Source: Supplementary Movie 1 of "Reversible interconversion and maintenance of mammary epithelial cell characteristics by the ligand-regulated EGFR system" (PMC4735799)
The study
The authors grow MCF10A cells, an immortalised human mammary epithelial line that needs EGF receptor signalling to proliferate, in medium with one of two ligands at equal molarity (about 1.8 nM): EGF (10 ng/mL) or amphiregulin (AREG, 20 ng/mL). They compare the cells' shape, movement, markers and signalling.

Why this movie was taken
It is part of the basic description of living cells under each ligand. From the file order this should be the EGF culture, with its partner movie showing the AREG culture; no label in the frames confirms this. Cells were at the fourth subculture, and imaging started the day after plating. Single panel, transmitted-light greyscale, no fluorescent marker. The printed clock runs from 0 h to 44 h over 265 rounds, about 10 min apart; the file has 133 frames, so about 20 min per frame. No scale bar is visible.

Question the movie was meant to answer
How do the cells move, divide and position themselves relative to their neighbours over about two days in this medium?

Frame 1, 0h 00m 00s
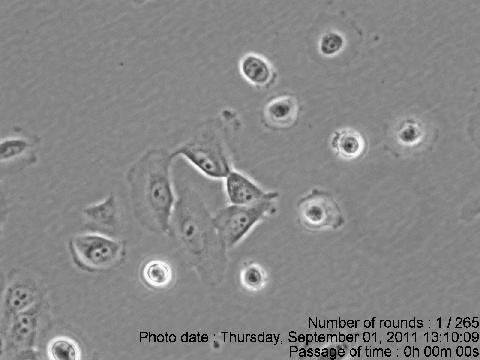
These are MCF10A cells, human mammary epithelial cells that make little growth factor of their own and depend on added ligand to cycle. EGF or AREG binds the EGF receptor and drives ERK and PI3K signalling, which pushes cells through G1 and also promotes actin-driven protrusion and turnover of adhesions. E-cadherin junctions pull the other way, holding neighbours in epithelial islands. The ligands are known from other work to differ in how they route the receptor: EGF sends more of it to degradation, while AREG favours recycling. The movie asks how cells balance migration, division and cohesion in one ligand, probably EGF here.

A day after plating, the culture is sparse, with most of the substrate free, so contact inhibition should be weak. The cells are in mixed states. About five have spread thin and flat, with nuclei and dark nucleoli visible, and touch in a loose group around an open gap. Their contacts are partial, some only at narrow points, and taut concave edges suggest contractile tension. Most others are single and rounded, phase-bright because they are thick. Several have a thin skirt of lamella, so they are attached, perhaps still spreading or between bouts of movement. The brightest spheres could be mitotic, poorly attached or dying; one frame cannot say.

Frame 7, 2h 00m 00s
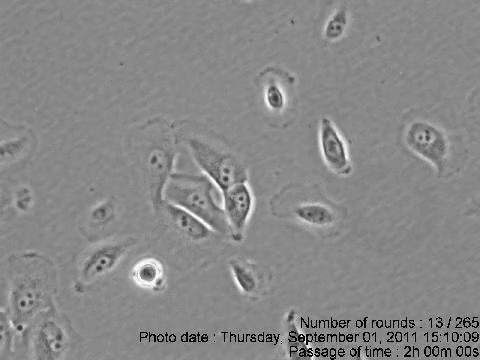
The cells are crawling actively while the central group holds together and rearranges. One member moves into the open gap and spreads between its neighbours, so the gap shrinks to slits. The outer cell first pushes a ruffling edge away from the group and comes close to a single cell at about 1 h to 1 h 20 min. It then withdraws, swings back and lies alongside its neighbours by 2 h. Its tether never visibly breaks, so junctions, probably E-cadherin based, seem to slide and remodel while actin protrusion pulls outward. That single cell now extends a broad lamella toward the group.

Most rounded singles elongate or flatten without dividing, and one crawls out of view within about 100 minutes. This corrects my suspicion of mitosis or death for most of the bright cells: they were cycling between compact and spread states. One sphere stays round throughout, longer than a typical mitosis, so it is probably poorly attached, arrested or dying.

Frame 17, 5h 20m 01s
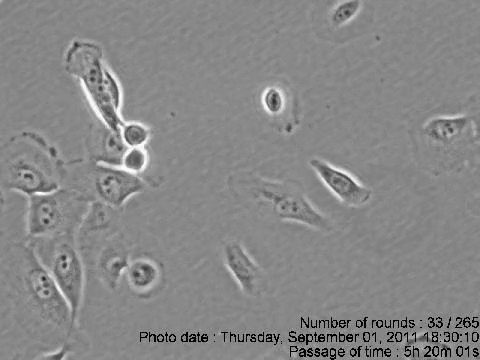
The group gains the first division seen here while its members trade places. At 4h 40m a spread cell inside the group has a pale nucleus with indistinct nucleoli. By 5h it is a bright sphere with a dark central bar, probably a metaphase plate, and by 5h 20m two small, equal, phase-bright cells sit in its place, so flat cell to cytokinesis took about 40 minutes. Before that, the outer cell stretched far out on its tether and rounded. It then swung up the group's flank to lie beside the top cell by 3h 40m, so contacts probably serve as pivots for crawling. The group shifts toward a second cluster, and by 5h 20m the two form a loose chain, while several singles on the far side stay apart.

The persistent sphere was not dying: it elongates as one cell by 3h 40m, holds two nucleus-like bodies at 4h, and by 4h 20m two joined cells occupy its place, perhaps a late division or a cell hidden beneath it. Another single rounds at 2h 40m and respreads as one cell, so rounding alone does not mean mitosis.

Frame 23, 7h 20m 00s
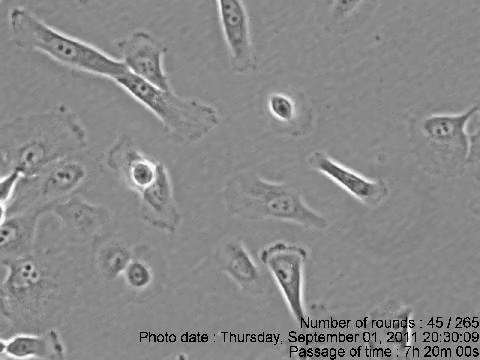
The group now breaks apart, as migration outpulls contacts that had previously remodelled without parting. The new daughters flatten and grow apart from 5h 40m, re-forming adhesions after mitosis. A thin strand still joins them at 6h 40m, either a tether or a late cytokinetic bridge, and is gone by 7h. The upper pair's thread to the group is lost by 6h 20m. That pair keeps one daughter as a trio, with a broad lamella forward and a long taut tail behind, so front protrusion and rear contraction are probably unbalancing the junctions.

A spread group member rounds sharply at 6h 20m, drawing out a thin fibre toward its neighbour, which rejoins the cells on its left, and is a full sphere with a dark centre at 6h 40m. From 7h a bright body about a sixth narrower sits over a second, flattening one beside the other daughter. Halving a sphere's volume would shrink it by about that much, so this is probably a second mitosis in which one daughter spreads first, although no furrow was caught. Several singles barely travel, while a wedge-shaped cell with a ruffling front crawls in, showing how unevenly motility is distributed.

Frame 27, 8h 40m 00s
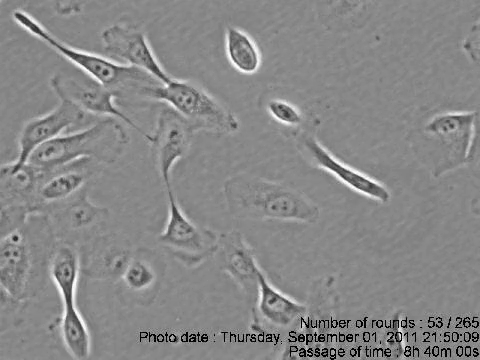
The broken-up group reconnects, now as a loose chain instead of a compact island. By 7h 40m three linked, flat cells lie where a bright body, a spreading one and an earlier daughter had been, which supports the second mitosis and shows both of its daughters attached again.

The uppermost of the three leads with a lamella and reaches the cells on its left and the former trio by 8h 40m, its rear drawn into a thread. The middle cell comes up against the trio's front cell, while the lowest crawls the opposite way on a lengthening strand. Junctions are probably holding at small points while opposing protrusions stretch the cells between them.

The wedge-shaped cell reverses after meeting a single cell, yet stays attached by a narrow process, so contact seems to redirect crawling without stopping it. A joined pair also moves in from below, while the upper single retracts its tail and becomes compact.

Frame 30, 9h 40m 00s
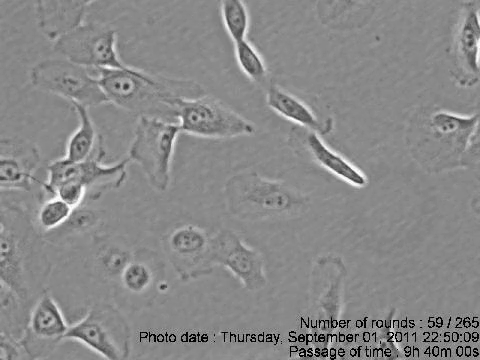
Two more cells divide, each followed here from rounding to separate daughters, so this ligand is supporting proliferation alongside migration. The upper single, whose compaction at 8h 40m now looks like premitotic retraction, is a sphere at 9h, a touching pair by 9h 20m and two elongating daughters by 9h 40m, still joined at a narrow waist. A flat cell beside the left-hand group, its nucleus already coarse and mottled, follows the same timing; banded dark material at 9h is probably condensed chromosomes. It divides against its neighbours, so neither isolation nor contact blocks mitosis here.

The chain's lowest cell loses its strand by 9h, rounds up somewhat and spreads against another neighbour. Meanwhile the former trio's long tail retracts and its cells flatten together, and a group cell's process reaches the chain by 9h 20m before shortening. Cohesion is thus rebuilt locally as other links fail.

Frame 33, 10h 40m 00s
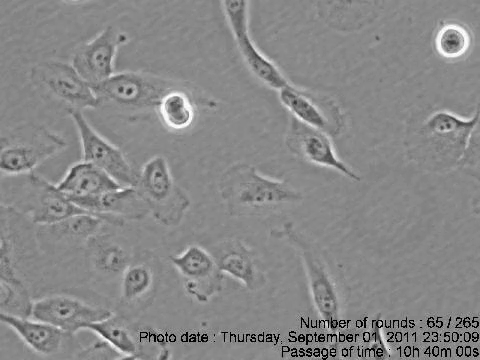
Mitosis now pulls a cell out of the chain, and the chain's contacts give way around it. The trio's front cell still stretches from its lower neighbour at 10h. It becomes a bright teardrop by 10h 20m and a notched sphere with two dark lobes by 10h 40m, probably late anaphase or the start of furrowing. Rounding likely reflects cortical actomyosin tension and disassembly of most focal adhesions. The lower neighbour's link to it is lost by 10h 20m; that neighbour then withdraws its tail and crawls away behind a broad lamella.

A second cell near the upper right rounds in 20 minutes with dark material at its centre, so probably another mitosis, not yet proven.

The left-hand daughters flatten by 10h and show clear nucleoli by 10h 20m, so nuclei re-form and adhesion returns within about an hour, tightening that group. The upper daughters remain joined at a waist, and the lower one elongates to meet the next pair, making a line of four.

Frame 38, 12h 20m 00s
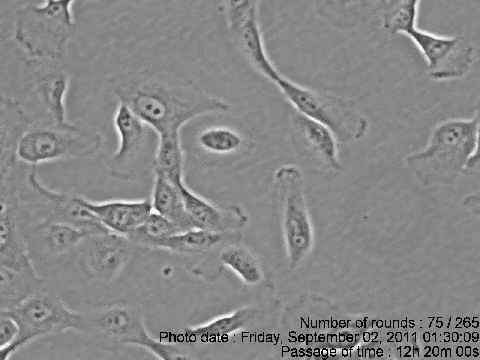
The mitosis that had loosened the chain now reconnects it, because the daughters spread into the gap between two groups. The notched sphere is two cells by 11h, which supports the furrowing reading; one flattens before the other, beside the upper cell with two prominent nucleoli. By 11h 40m the second daughter has stretched down to the lower island while its sister stays against the upper cell, and they hold this column to 12h 20m. Its taut concave sides suggest actomyosin tension carried through new junctions. The upper right rounding also proves to be mitosis, with two bodies by 11h and two flat daughters by 12h 20m, joined at a narrow point.

Cohesion is still selective. One island cell retracts its long tail by 11h 40m and packs in, while the upper cell's other neighbour swings downward and leaves the cell behind it. In the lower pair, a thread stretches at 12h and is lost by 12h 20m. A lone flat cell contracts to a compact oval, perhaps before mitosis, but earlier cells compacted without dividing.

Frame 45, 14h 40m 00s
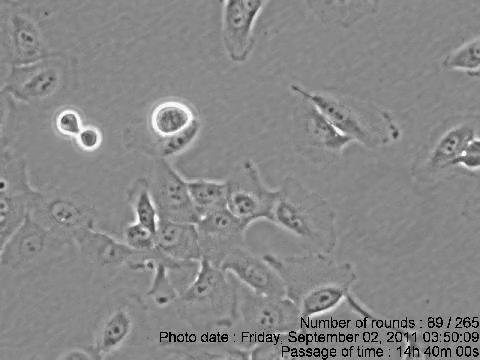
The central cells now gather into a broader, tighter sheet while division continues within and beside it. The column collapses downward: its cell and the upper cell's other neighbour pack in by 14h, and the long single cell compacts, respreads and joins the opposite edge. Bright, continuous borders by 14h 40m suggest junctions are lengthening beyond the earlier point contacts, though no marker shows E-cadherin.

An island cell rounds by 12h 40m with a dark central band, probably a metaphase plate, and is already dividing at 13h. Its daughters wedge back among neighbours but stay compact, perhaps because free substrate there is limited. A flat cell to the left retracts over about an hour, becomes a sphere at 14h 20m and by 14h 40m is two equal spheres joined at a waist, so cytokinesis.

The compact oval did not divide; it spread under the upper cell, which lost its long contacts to the column and is now a sphere, probably mitotic. The line of four splits by 13h 20m, so cohesion remains local.

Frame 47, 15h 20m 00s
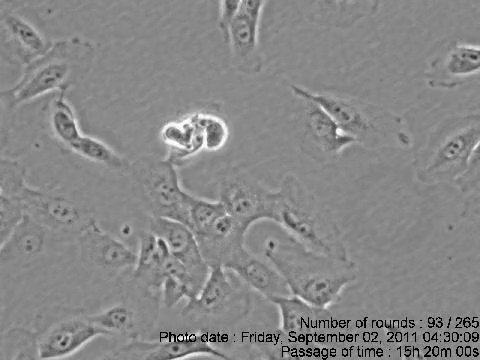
The left-hand mitosis finishes and its daughters quickly regain adhesion. The two joined spheres are still bright at 15h, with thin lamella emerging, but by 15h 20m they are flattened, elongated cells touching end to end. One reaches the upper-left cell through a fine process and the other extends toward the central sheet, so division again helps bridge groups.

The upper sphere, round with mottled contents at 15h, is by 15h 20m two large lobes separated by small, irregular blebs. This supports mitosis, probably cytokinesis with cortical blebbing as actomyosin contracts. Blebbing death is the alternative, and respreading would settle it. Its flat partner stays beneath and now touches the sheet.

Within the sheet, the two compact cells at the left edge squeeze together at 15h, then flatten in among their neighbours. The lower right cell loses its long tail by 15h 20m and meets the cell above it, apparently enclosing the open bay as cohesion extends around it.

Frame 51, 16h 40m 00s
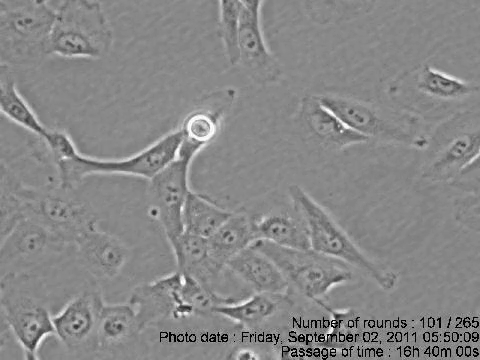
The upper mitotic cell's progeny respread and link two groups, so a growing line of cells now carries tension between the left-hand daughters and the sheet. One spread cell emerges from the blebbing mass by 15h 40m, shows clear nucleoli by 16h 20m and reaches the nearer left-hand daughter with a long process. Three bodies can be told apart at 15h 40m to 16h: this cell, the flat partner with its nucleolus, and a compact sphere about a sixth narrower than the mitotic cell. The sphere is therefore probably the second daughter, and the blebbing was cytokinesis. It is still round at 16h 40m over the flat partner's lamella, so it is either slow to respread or dying.

The sheet's upper-left cell stretches up to meet them, and its smooth concave edges suggest actomyosin pulling through new junctions. Cells spread across the bay and close it by 16h, but cohesion remains selective. The rightmost cell narrows into a spindle with a long process pointing away, while the sheet's left edge has withdrawn from its flat neighbour. At the sheet's lower edge a refractile, granular deposit appears by 15h 40m, perhaps remains of a dying cell.

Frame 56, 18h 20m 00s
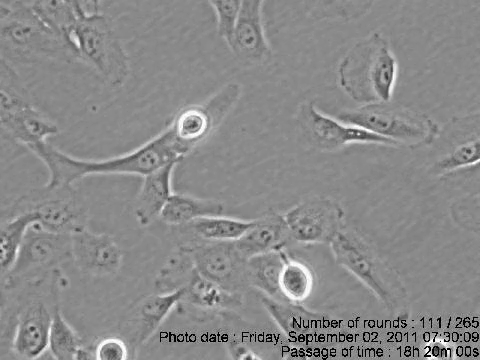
Mitosis cuts the link between the upper line and the sheet, then rebuilds it within about an hour. The stretched connecting cell shortens by 17h 20m and lets go of the sheet as a sphere at 17h 40m, held to the line only at a small point. It is two bodies at 18h and two flattening daughters by 18h 20m. Sheet-edge cells reach toward them at 18h, and one is drawn into a taut spindle by 18h 20m, so protrusion from both sides probably restores the junction and its tension.

In the sheet's lower right, a gap opens by 18h beside a cell with a large, distinct nucleus, which by 18h 20m is a sphere on a thin retraction fibre. That is probably mitotic entry. Rounding cells at the lower left have an unclear fate.

The upper sphere stays round while the flat cell around it extends a long lamella; such persistence makes ordinary mitosis unlikely and favours a poorly adhering daughter or dying body. At right, the single crawls behind a broad fan to the neighbouring pair.

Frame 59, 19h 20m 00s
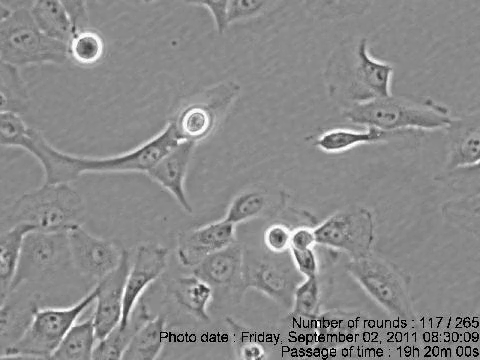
Division opens the sheet's upper edge while migration breaks its link to the upper line. The sphere on its retraction fibre has a dark central band at 18h 40m, probably a metaphase plate, and two bodies replace it by 19h, confirming mitosis. The edge cell above contracts to a bright spindle at 19h. By 19h 20m two small, similar spheres lie near its former place; their size suggests a rapid second division, but no furrow was caught and crowding blurs which daughter is which. At the lower left, a sphere gives way to two narrow cells by 19h that elongate by 19h 20m, so that rounding too was probably mitotic.

The restored bridge stretches to a thin tail at 19h and parts by 19h 20m. One cell packs into the sheet and the other keeps a pointed tail, as if tension exceeded the junction's hold. At the upper left, a cell retracts into a sphere tethered to neighbours, probably entering mitosis. The persistent upper sphere still neither divides nor spreads.

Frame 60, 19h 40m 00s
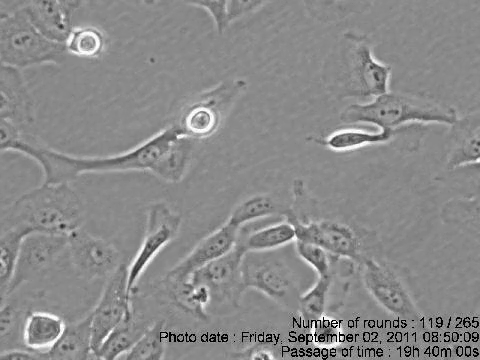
The newly divided cells at the sheet's upper edge re-adhere within about 20 minutes, helping to restore the edge that mitosis had opened. The left sphere is now an elongated cell with a clear nucleus, stretched between the left-hand sheet cells and a narrow contact on the right. Its rapid respreading supports the division inferred earlier. The second sphere is gone, and its daughter has probably flattened into the crowded cells on the right, although I cannot separate it confidently. A smooth concave edge still borders free substrate below, consistent with contractile tension carried through these contacts.

Other cells let go as these attach. A lower-left cell withdraws its long processes and becomes a thick, bright, compact body, perhaps entering mitosis. Its neighbour narrows to a spindle. The cell that lost the bridge retracts its pointed tail and broadens beneath the upper line, suggesting release of tension. The upper-left sphere is about a fifth narrower than 20 minutes before and sits against a flatter, angular body, so it has probably just divided, with one daughter already spreading.

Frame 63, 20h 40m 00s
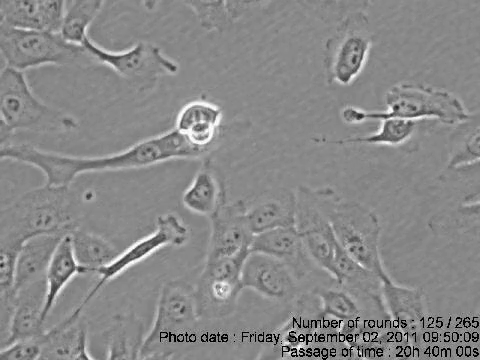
Two suspected mitoses resolve here, and the new daughters go straight into migration. The lower-left compact cell is a mottled oval at 20h and two elongated cells by 20h20m. By 20h40m these have crawled apart, joined by a thin strand that could be a late cytokinetic bridge or an adhesive tether. At the upper left a compact cell lies beside a spread one with its own nucleus at 20h, and both are flat by 20h20m, so that sphere divided too and its daughters respread unequally.

The persistent sphere stays round while its flat partner retracts its long lamella and, by 20h40m, rounds beside it with dark internal bands, perhaps condensed chromosomes. The two are therefore probably separate cells, with only the partner preparing to divide.

The spindle cell reaches the upper line by 20h on a long tail, then retracts it and joins the sheet's edge instead, a brief bridge. Meanwhile the sheet flattens and seals most of its bay, while the upper cell of the right-hand trio detaches and compacts.

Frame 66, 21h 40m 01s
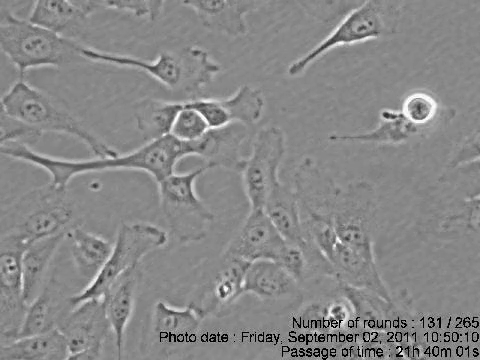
The upper mitosis completes, and its daughters re-adhere beside the line within about 40 minutes. The partner's dark bands at 20h40m were condensing chromosomes, because at 21h it is still one large sphere with a single dark mass, probably at metaphase. By 21h20m two flattening cells flank the smaller persistent sphere, so division fell between, and one has a broad lamella by 21h40m. The sphere then loses its brightness and flattens into a polygonal cell with a visible nucleus between them. It was therefore a viable, slow-spreading cell, perhaps helped by new neighbours to adhere to.

The compact cell at the sheet's edge changes partners. It narrows to a teardrop still tailed to the sheet at 21h, lies along the line by 21h20m, and hangs from it on taut concave edges by 21h40m. A sheet cell meanwhile extends up toward the line, and a left-hand cell reaches it with a long process, so the groups are converging.

At right, the pair's upper cell retracts into a sphere, probably entering mitosis, while the detached compact cell crawls off with a long tail, having not divided.

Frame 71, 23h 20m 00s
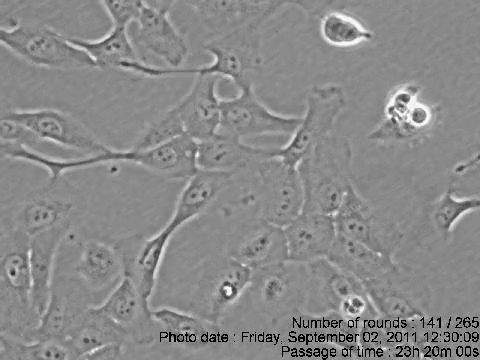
The upper line and the sheet now fuse through several contacts, turning separate groups into a network with a large free space inside. The cell hanging from the line attaches to the sheet by 22h, then loses its hold above by 22h20m. A left-hand group cell takes over, extending upward to reach the line by 22h40m; by 23h two cells lie end to end in a column down to the lower group. A sheet cell bridges to the line on the other side, and a tailed cell joins from above. Smooth concave edges support tension shared across junctions.

The right-hand sphere stays round until 23h, longer than most mitoses here, and by 23h20m is a cluster of uneven bodies. This could be mitotic delay ending in death or a violently blebbing cytokinesis, and the earlier blebbing cell's survival argues for caution. The upper single retracts its tail by 23h and becomes a bright oval, perhaps preparing to divide. At the far right a cell rounds at 22h20m and by 22h40m is a sphere joined at a narrow waist to another body, so it is probably dividing; the visible daughter flattens within 20 minutes.

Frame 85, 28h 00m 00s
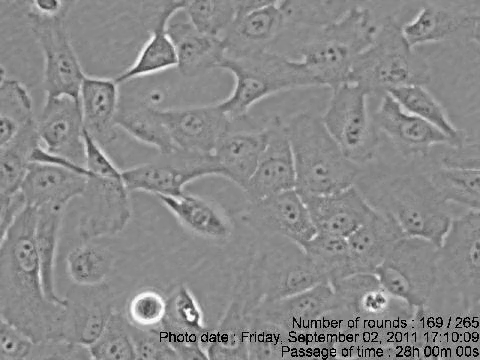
Three mitoses finish and their progeny help close the culture into a broader sheet, while migration breaks the column below. The right-hand blebbing cluster resolves into three spread cells by 25h 40m, matching two daughters plus the original partner. That favours violently blebbing cytokinesis over the death I had considered. The upper oval is two joined bodies at 24h. A new upper-left sphere, anchored by a beaded retraction fibre at 24h, is two bodies by 24h 20m.

The sheet's tall upper cell lets go of the line at 24h, then reaches the right-hand cells by 25h 40m. By 28h these, the upper line and the sheet are largely continuous around the bay between them, which thinly spread cells are narrowing from below while its upper rim stays sharp and concave.

The column's upper cell gives up its lower-left neighbour by 24h 20m and hangs between line and sheet. Its link to the line thins to a strand by 25h 40m and is gone by 26h, probably because tension exceeded its small junction. Line cells then spread into the freed space. At the lower border of that space a phase-bright sphere appears by 28h, possibly entering mitosis, while the isolated disc-shaped cell ruffles around its rim but barely travels, perhaps lacking a stable front.

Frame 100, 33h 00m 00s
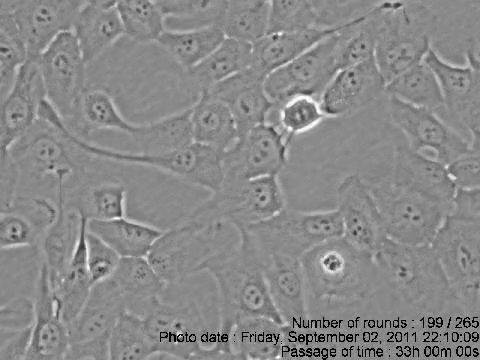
A burst of division adds cells and junctions straighten and lengthen, yet the sheet still opens under its own pulling. Five cells divide within about two hours: the lower sphere and an upper-left cell are each two bodies by 28h 20m, the dark oval below the line rounds and is two bodies joined at a waist by 28h 40m, a left-hand cell rounds at 29h and is two by 29h 20m, and a pair appears at the right edge by 29h 40m. Related cells may be cycling together, or this may be chance.

Incoming cells reach the isolated disc cell by 30h 40m and border it, so it joins a group without travelling far. By 33h, that group has sharp, straight borders and angular corners, suggesting tension at junctions, while free space opens above.

Closure was therefore temporary: a large gap now splits the sheet's right side. A spindle cell spans it on a fine tail at 32h, then loses its hold and shortens into a granular cell on the upper rim by 32h 20m. Its neighbour rounds with dark central bands by 33h, probably in mitosis. The lower-right refractile cluster lies as a dark-cored body over or inside a flat cell, possibly engulfed remains, while the older granular deposit breaks up and fades.

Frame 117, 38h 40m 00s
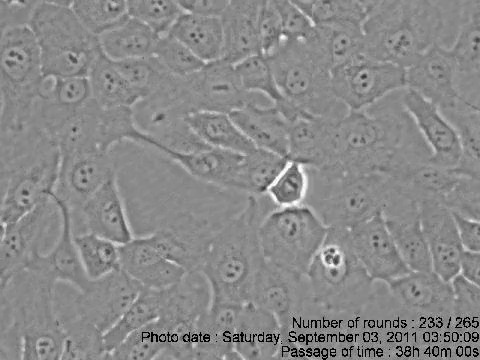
Cell division now helps the sheet reseal its large right-hand gap, because mitoses along the rim supply daughters that spread into it. The suspected mitotic cell is a sphere at 33h 20m and two cells by 33h 40m, and these flatten along the upper rim by 34h 40m. A second rim cell rounds with a central band at 35h, is two bodies at 35h 20m and flat cells by 35h 40m. A third, on the lower right, is a bright body at 36h and two joined bodies at 36h 20m. Thin lamellae cover most of the gap by 37h 40m, so actin-driven spreading probably does the covering.

Divisions also continue away from the gap: joined pairs appear at the upper left at 34h, at the lower left and near the top at 35h 20m to 35h 40m, at the right edge at 36h 20m and near the top again at 37h 20m. A banded, angular cell is probably in mitosis at 38h 40m. Crowding has therefore not yet stopped cycling. One flat cell keeps a dark bar for about five hours without rounding, so it is probably a nucleolus, not a metaphase plate.

Tension still opens space elsewhere, below the long tapered cell. The dark-cored body persists, compatible with engulfed remains.

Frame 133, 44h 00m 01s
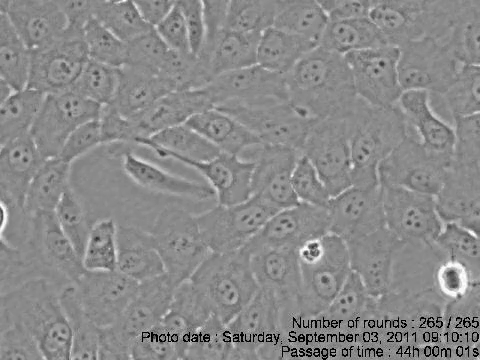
Division continues as the culture nears confluence, so crowding has still not stopped the cycle, and motility also persists at free edges. The banded angular cell is two bodies at 39h, wedged between neighbours, and these flatten by 39h 40m, confirming mitosis. At the upper left, a bright oval at 39h 40m is two bodies by 40h 20m, and a pair near the top follows at 42h 40m.

The left gap shows how division releases cells to move. One cell there rounds on a retraction fibre at 40h 40m, which reopens space, and its two daughters at 41h stretch along the rim. Its neighbour, which spanned the gap, loses its lower hold by 41h 20m, is drawn into a pointed spindle, rounds at 42h and is two joined spheres at 42h 20m, clear cytokinesis. By 43h one probable daughter seems to flatten into the rim, while the other stretches across the gap. By 44h it has lost its rear contact and lies against the opposite rim, probably through front protrusion and rear retraction.

Elsewhere flat polygonal cells share long borders, and a new lower-right sphere may be entering mitosis. The flat cell keeps its dark bar without rounding, strengthening the nucleolus reading. The dark-cored body persists beside an intact nucleus, still compatible with engulfment. Cohesion thus grows without fixing cells in place.

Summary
MCF10A cells balance receptor-driven crawling and cycling against cell-cell junctions, and here motility and division kept remaking cohesion. At 0 h the culture was sparse, with one loose group and many compact singles. By 2 h most singles had spread or elongated, and the group broke apart by 7h 20m. The first division was at 5h 20m, and about three dozen followed in the field, spread through the whole movie. Rounding cells often lost contacts (10h 20m, 17h 40m), but daughters usually respread within about an hour and often bridged groups (12h 20m, 18h 20m). Links stretched into threads and parted (19h 20m, 26h), probably when tension exceeded small junctions. Groups fused into a network by 23h 20m and a broad, still open sheet by 28 h. A large gap then opened by 33 h and was largely covered by 37h 40m, as cells divided along its rim. At 44 h the culture was nearly confluent, with long shared borders, yet one cell had just crossed the remaining left gap.

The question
The movie answers much of it. Cells crawl singly or on tethers, swap neighbours and reverse after contact (2 h to 8h 40m). Local movement per 20 minutes roughly halves between the first and last quarters, as free space fills. Cells divide both in isolation and against neighbours (9h to 9h 40m), and still do so near confluence (42h 20m). Positioning shifts from scattered cells and loose chains (9h 40m) to tension-bearing lines (16h 40m, 21h 40m) and then a broad polygonal sheet (44 h), in which cohesion is extensive but reversible. The movie that seems to be its partner, recorded separately in the same format, looks very different: its cells grow as compact, smooth-edged colonies that seldom shed members. The paper's supplement counts far fewer nuclear clusters with AREG (87 from 216 nuclei) than with EGF (205 from 241), so the scattering here fits EGF, although no frame carries a ligand label. Lineages and single-cell speeds were not measured, cells enter and leave the field, and overlap hides some fates.

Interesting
1. Mitosis may drive both junction loss and gap repair: rounding released contacts, and daughters then spread into free space (10h 20m to 12h 20m, 40h 40m to 44 h). The sequence is clear, but its importance relative to crawling is uncertain. Blocking mitotic entry with a CDK1 inhibitor, while tracking E-cadherin-GFP and gap area, would test it.

2. A sphere left by a blebbing division, visible from 15h 40m and probably one of its daughters, stayed round for over five hours, then flattened between newly divided neighbours by 21h 40m. New contacts may have helped it to adhere, or it may have recovered independently; I am confident of the respreading but not of the cause. Another blebbing mitosis (23h 20m) also gave spread cells, so blebbing here did not mean death. Nuclear and E-cadherin reporters, with adhesion-blocking antibody, could separate these.

3. A refractile cluster, clear by 21h 40m, lay as a dark-cored body on or inside a flat cell by 33 h and persisted to 44 h beside an intact nucleus. A second deposit, seen from 15h 40m, broke into granules and faded by about 32h 40m, as digestion would predict. Many normal cell lines can engulf dead cells (PMC6695441), but surface debris is possible, so confidence is low. Membrane and lysosome markers with confocal sections, plus a caspase reporter, would test this.

